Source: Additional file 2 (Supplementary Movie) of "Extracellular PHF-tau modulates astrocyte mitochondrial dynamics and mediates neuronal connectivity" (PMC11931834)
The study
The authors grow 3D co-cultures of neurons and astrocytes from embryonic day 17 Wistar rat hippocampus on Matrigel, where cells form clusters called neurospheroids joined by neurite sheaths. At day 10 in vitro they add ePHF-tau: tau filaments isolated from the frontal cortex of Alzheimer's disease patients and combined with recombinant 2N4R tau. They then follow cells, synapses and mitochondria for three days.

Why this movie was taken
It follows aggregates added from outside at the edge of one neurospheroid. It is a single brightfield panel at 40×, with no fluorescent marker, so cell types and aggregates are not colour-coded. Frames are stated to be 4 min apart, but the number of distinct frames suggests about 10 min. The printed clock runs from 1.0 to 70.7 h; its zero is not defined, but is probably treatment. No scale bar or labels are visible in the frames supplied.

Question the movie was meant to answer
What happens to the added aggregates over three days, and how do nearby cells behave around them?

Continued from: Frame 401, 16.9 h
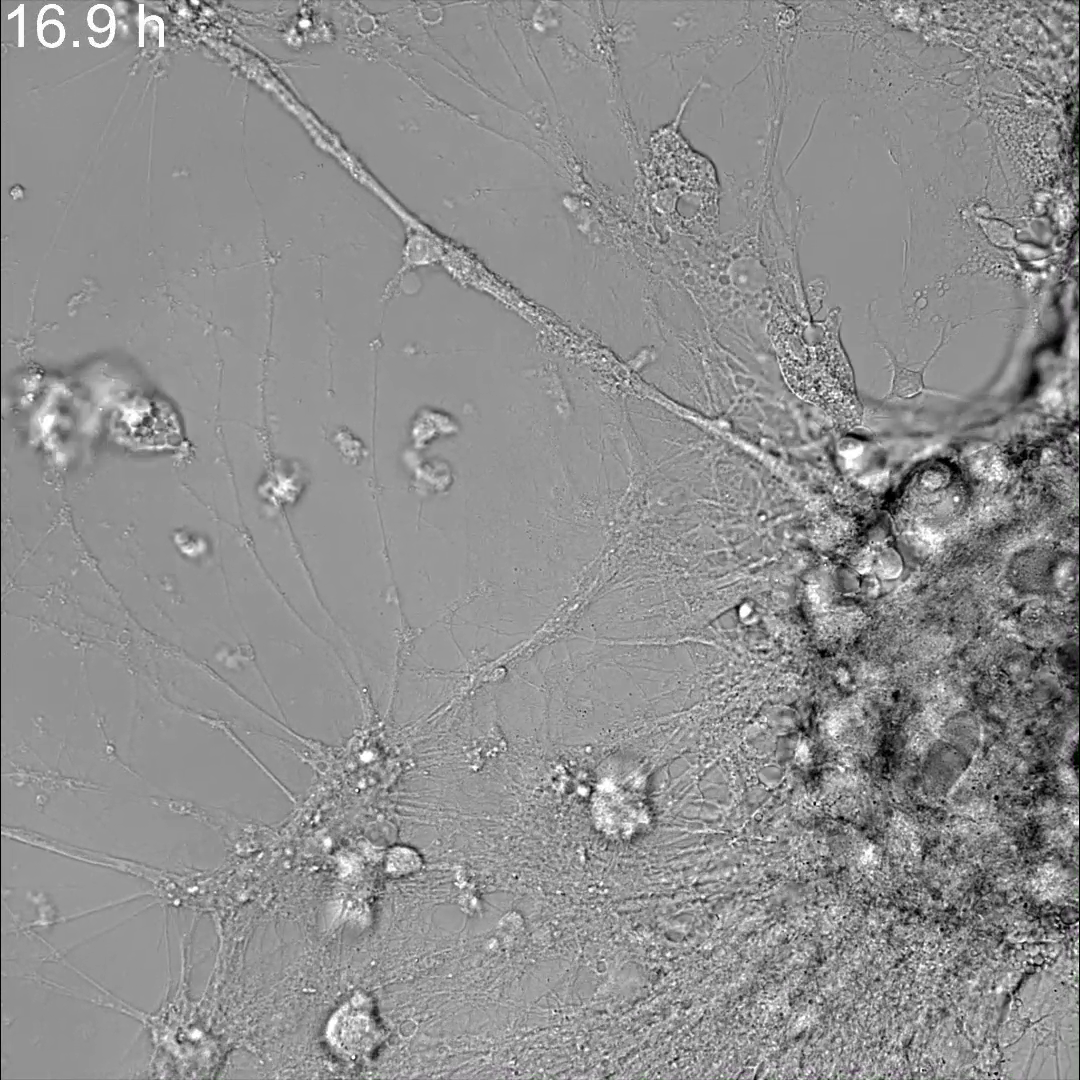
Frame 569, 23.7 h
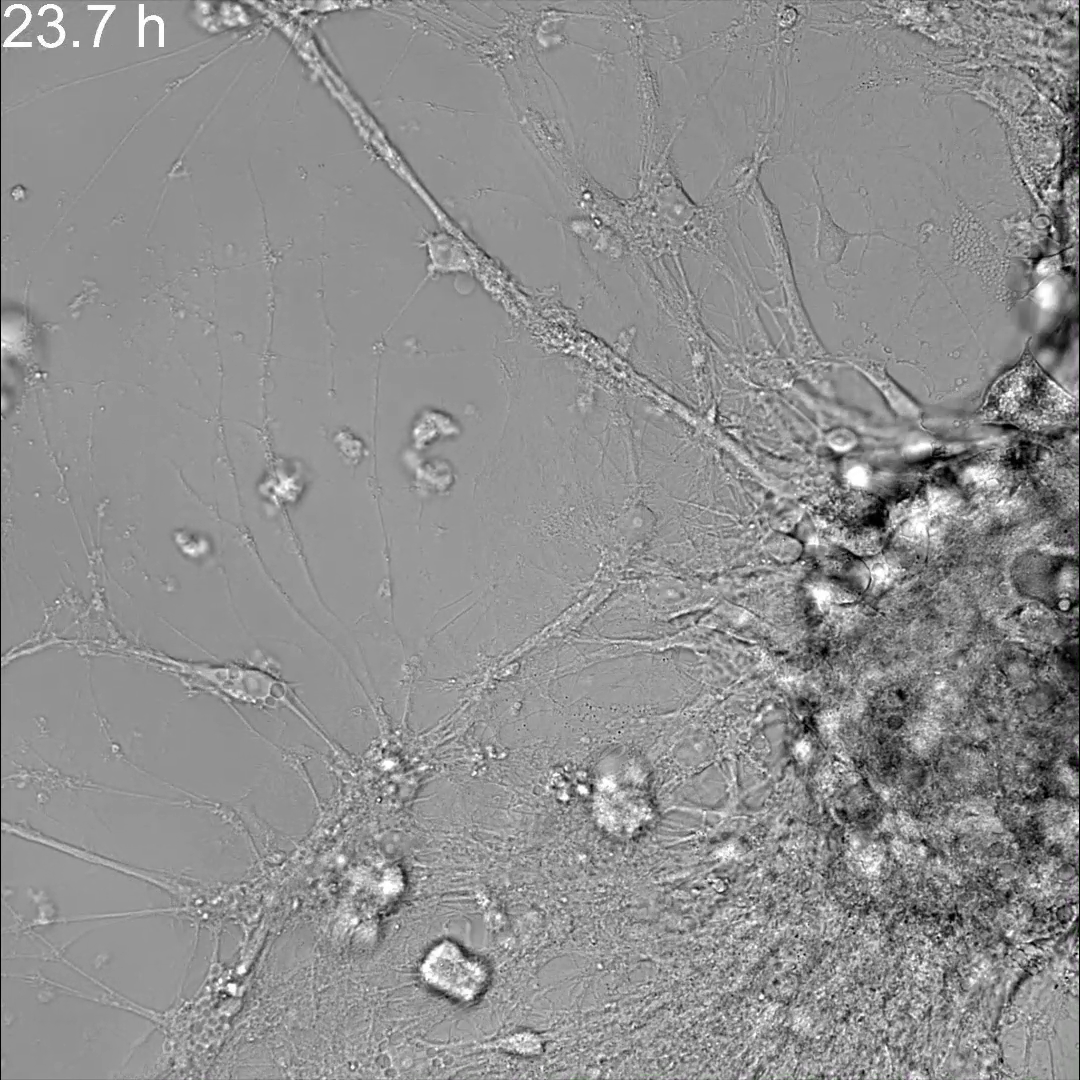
Vesicle-packed cells can pull aggregate, but here it recoils. The farthest clump, drawn inward by 16.9 h, slips back to the field edge by about 17.5 h as the cell lets go, so it was probably held by an elastic tether of neurites or matrix rather than ingested. Near the network junction, the bright, rounded cell reaches the clump by 17.8 h, stays about four and a half hours and leaves by 22.6 h, going about a body length. Such travel suggests a rounded phagocyte, perhaps aggregate-laden, but the clump remains. The small cell that had settled on this clump turns rounder and brighter from about 22 h, possibly a sign of stress. The open-field clumps barely move.

The small, branched cell crosses the gap with its processes, so it is motile.

Neurites are reorganising under load. A spindle-shaped cell appears near the field edge by 19.2 h and moves onto a newly consolidated tract toward the junction. The main sheath kinks at about 21 h and restraightens by 22.6 h, implying restored tension without rupture. Meanwhile the gap's curved neurite margin splits into strands converging on a flattened cell, probably by adhesion and pulling.

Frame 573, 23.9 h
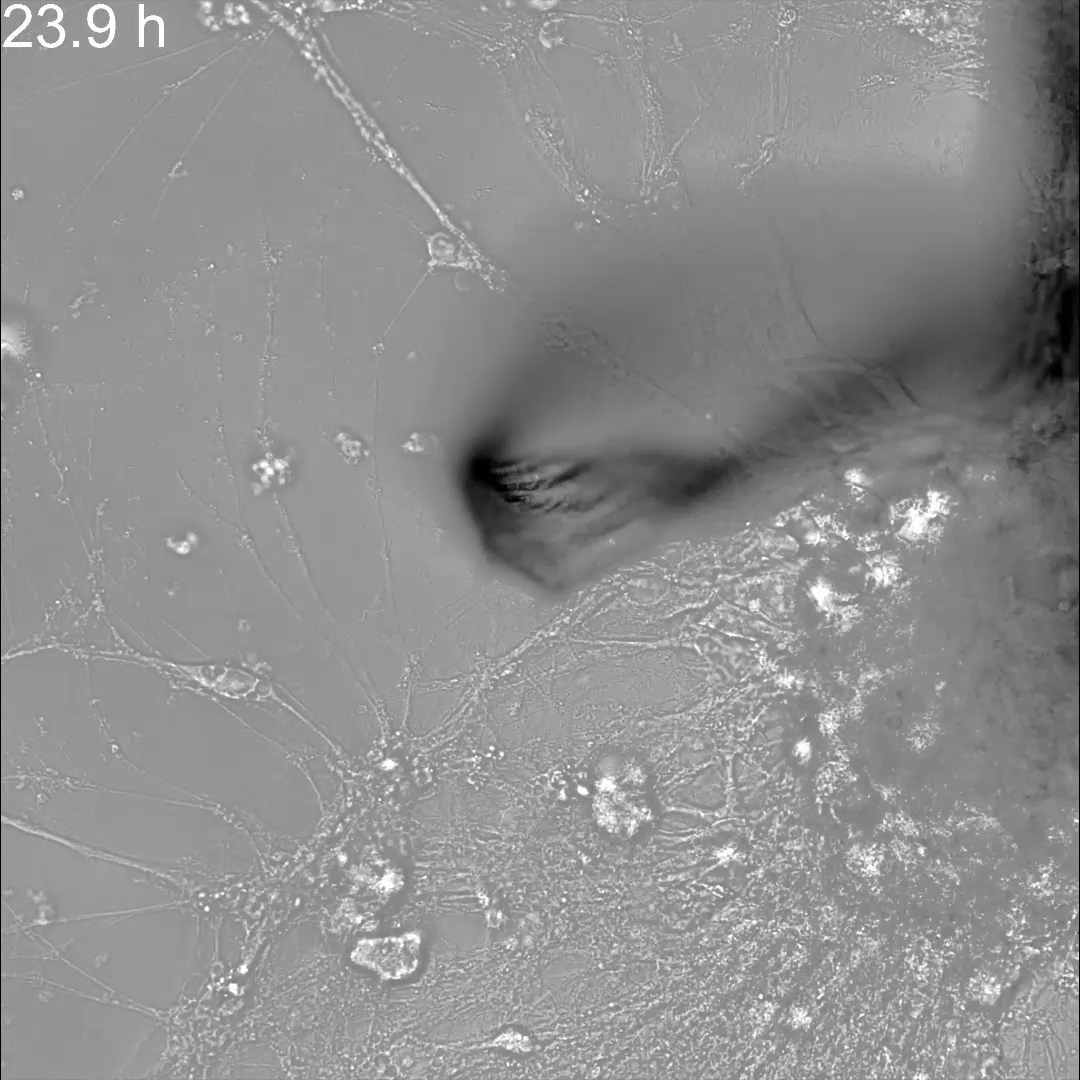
A rounded cell is crawling back toward the aggregate clump near the network junction. This compact, bright body covers about its own length over the mat between 23.7 and 23.9 h, changing from a block to a tapered trapezoid and ending beside the clump. Active reshaping during travel argues for an actin-driven motile cell rather than loose aggregate. It is the body that left this clump about an hour earlier, so contact is repeated. Neither engulfment nor removal of the clump is visible.

Something large and out of focus, probably a fibre or film drifting in the medium, passes above the culture and differs in shape and place between 23.8 and 23.9 h. As it passes, the largest open-field clump, a two-lobed crescent, breaks up: one lobe remains at 23.8 h and only a small fragment at 23.9 h. This was probably mechanical stripping or dispersal, not clearance by cells. The object also hides the sheath's inner stretch and changes focus and contrast, so the apparent sheath break cannot be read as rupture. The sheath was continuous at 23.8 h, and the exposed neurites keep their arrangement.

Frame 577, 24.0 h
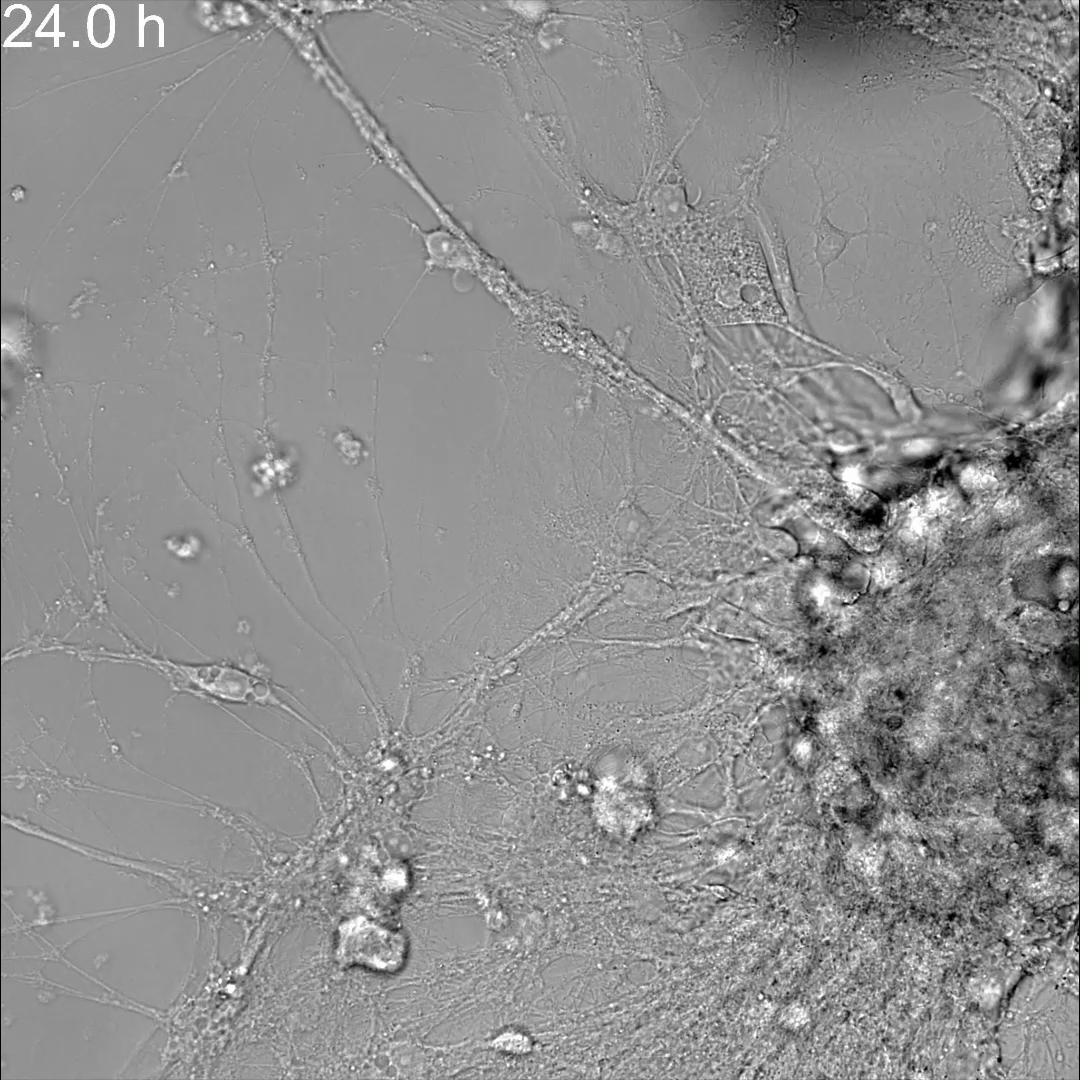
The neurite network has come through the disturbance intact, so the apparent gap at 23.9 h was obstruction, not axonal rupture. With most of the drifting material gone, the main sheath runs unbroken to the neurospheroid, still straight and so probably under tension. The mound's changed texture follows restored focus and contrast and does not show injury.

Aggregate did not come through intact. The last fragment of the crescent-shaped clump is gone and its site is bare, whereas the rosette-like clump, the small one beside it and the bead-like one remain. No cell was near the crescent, and it broke up as the object passed, so the loss is probably mechanical. It also shows that some aggregate was only loosely attached.

A large foamy cell is spread across the neurite bundle, its vesicle-packed body ending in a smooth, concave edge between strands. Such an edge is expected when actin and myosin pull between adhesion points. A small, branched cell lies in the neighbouring gap.

Near the network junction, the compact, bright body has moved a fraction of its length further and now abuts the aggregate clump, strengthening the case for repeated contact. Engulfment is still not visible.

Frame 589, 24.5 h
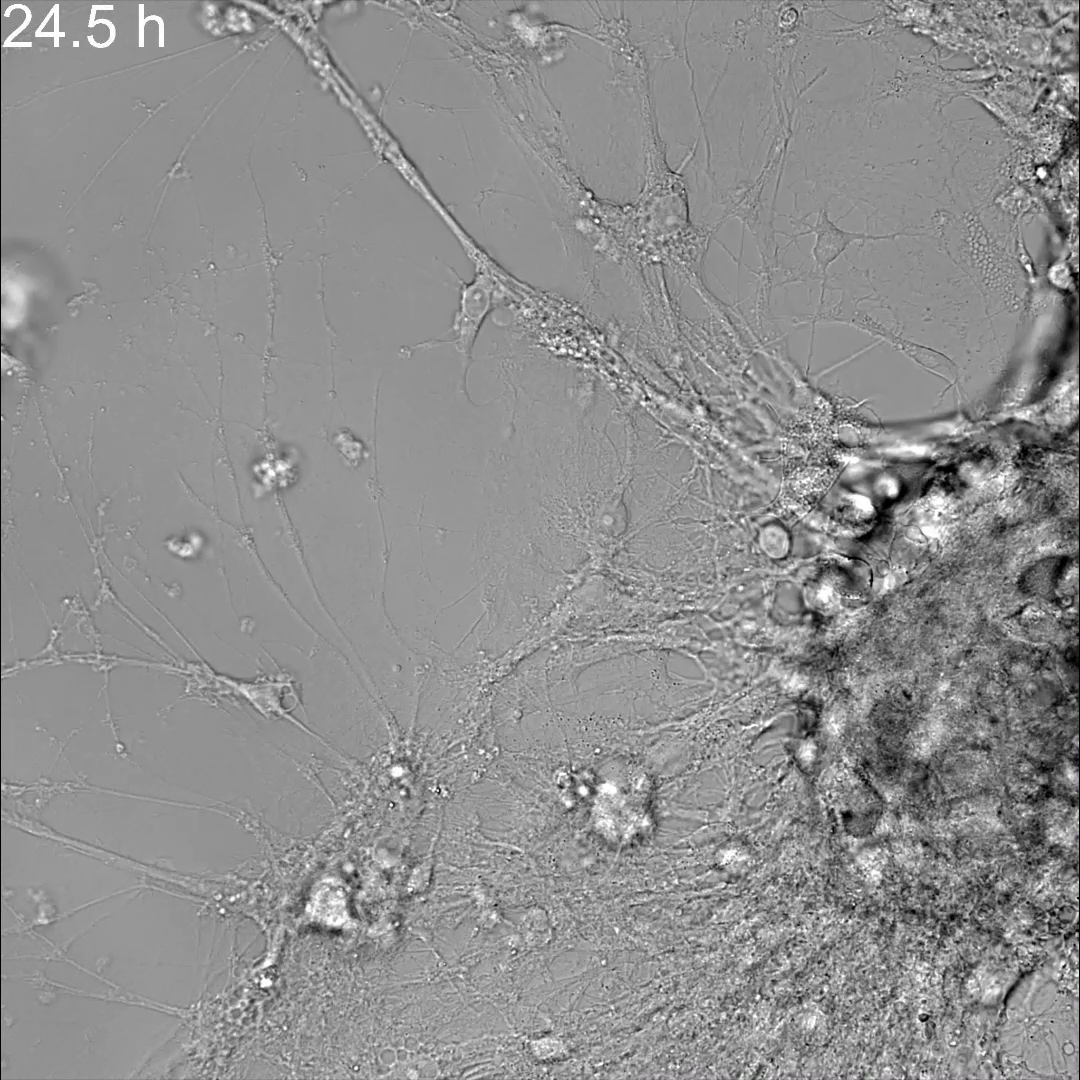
A large foamy cell is travelling inward along the neurite bundle to the neurospheroid, using repeated contraction and respreading. From its flattened state at 24.0 h it narrows between strands by 24.1 h, fans out near the mound by 24.3 h, then pulls into a compact, smooth-edged body at the rim by 24.4 h. At 24.5 h a vesicle-packed cell with ragged edges lies at the sheath's base, probably the same one respread. This supports fast, actomyosin-driven amoeboid movement.

Between 24.4 and 24.5 h many parts change at once: looped strands by the gap give way to thin, taut ones, the sheath bends at an attached cell that has elongated, and the spindle cell shifts. The recording may have paused here, so I would not calculate speeds. The sheath stays continuous.

Near the junction, the bright body and its clump rearrange into one bright mass beside a granular one. Engulfment is possible, but so is displacement. The small cell that sat on this clump was a bright sphere until 24.4 h; at 24.5 h a small, flat cell lies alongside instead, so it may have respread rather than died. The remaining open-field clumps stay put.

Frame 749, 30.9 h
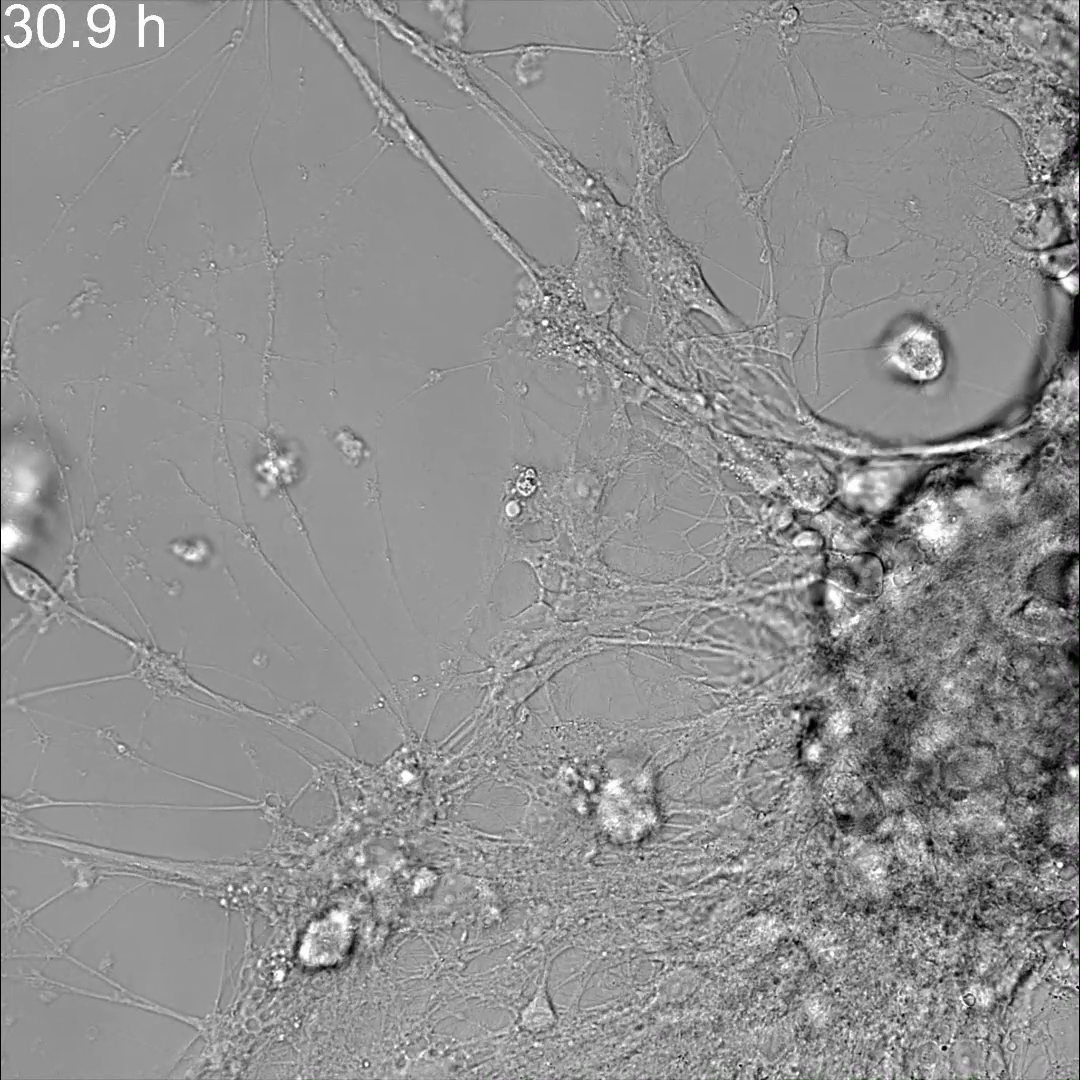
Motile foamy cells keep patrolling, and one encounter ends badly for another cell. The small cell attached to the sheath detaches at about 27.3-27.9 h and becomes spindle-shaped. A foamy cell crosses the open field at 27.9 h, passes against the rosette-like clump at 28.2 h without moving it, and touches the small cell at 28.4-28.6 h. That cell at once becomes lobed and rounds up, while the foamy cell goes on to the sheath. By 29.3 h it is two refractile bodies of unequal size that then shrink, favouring death and fragmentation over division. The timing suggests the contact triggered it, or that a phagocyte visited an already failing cell; one case cannot implicate tau.

Other foamy cells appear at the mound's edge, and a rounded one sits in the gap at 30.9 h. The open-field clumps and the large clump in the mat stay put. The bright body near the junction keeps changing outline, as a live cell would.

Neurites keep consolidating: loose strands beside the main sheath merge into a second thick tract, and those crossing the gap give way to a smooth, concave margin, as adhesion and tension would produce. The spindle cell travels outward between 27.7 and 28.8 h, probably pulling its tract with it. The main sheath remains continuous.

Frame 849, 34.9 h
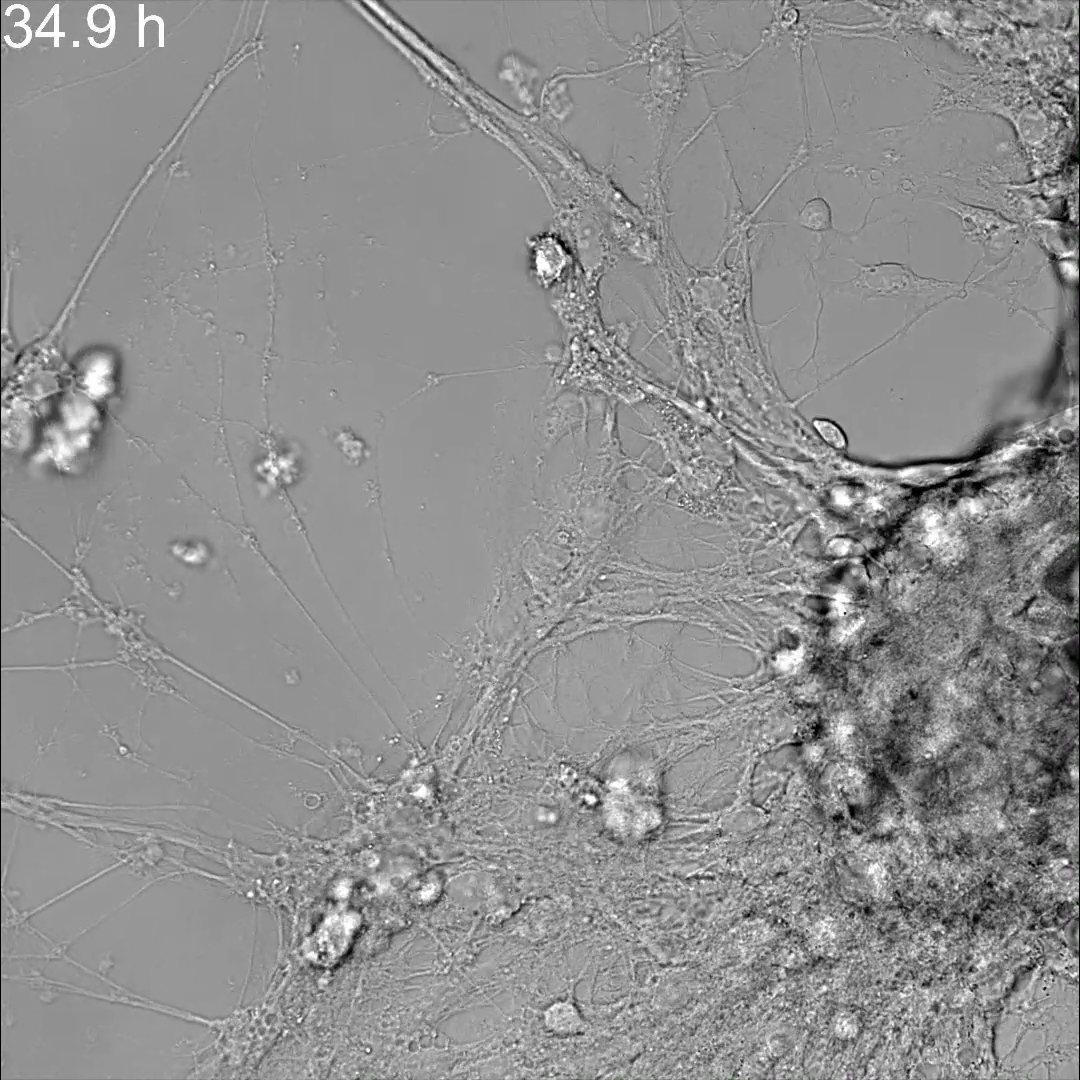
Cells and neurites are drawing aggregate at the far field edge into the network. The blurred mass there, which probably includes the clump a foamy cell pulled earlier, comes further into view from about 32.3 h. By 34.9 h it is a cluster of bright lumps beside a cell-rich neurite node, from which a straight tract now runs. Cell carriage or tension in the tract could move it; ingestion is not shown. The open-field clumps and the large clump in the mat stay put, so gathering remains local.

The main sheath and its neighbouring tract run together over their outer part by 34.9 h. In other cultures axons zipper in this way when adhesion outweighs tension [PMC5478281]. A fine process lengthens from the gap's margin from about 32.9 h and spans the gap by 34.9 h, probably real outgrowth, so neurites near aggregates can still extend.

Foamy cells keep rounding and respreading. The two refractile bodies thought to be dying disappear by 33.6 h, through engulfment or detachment.

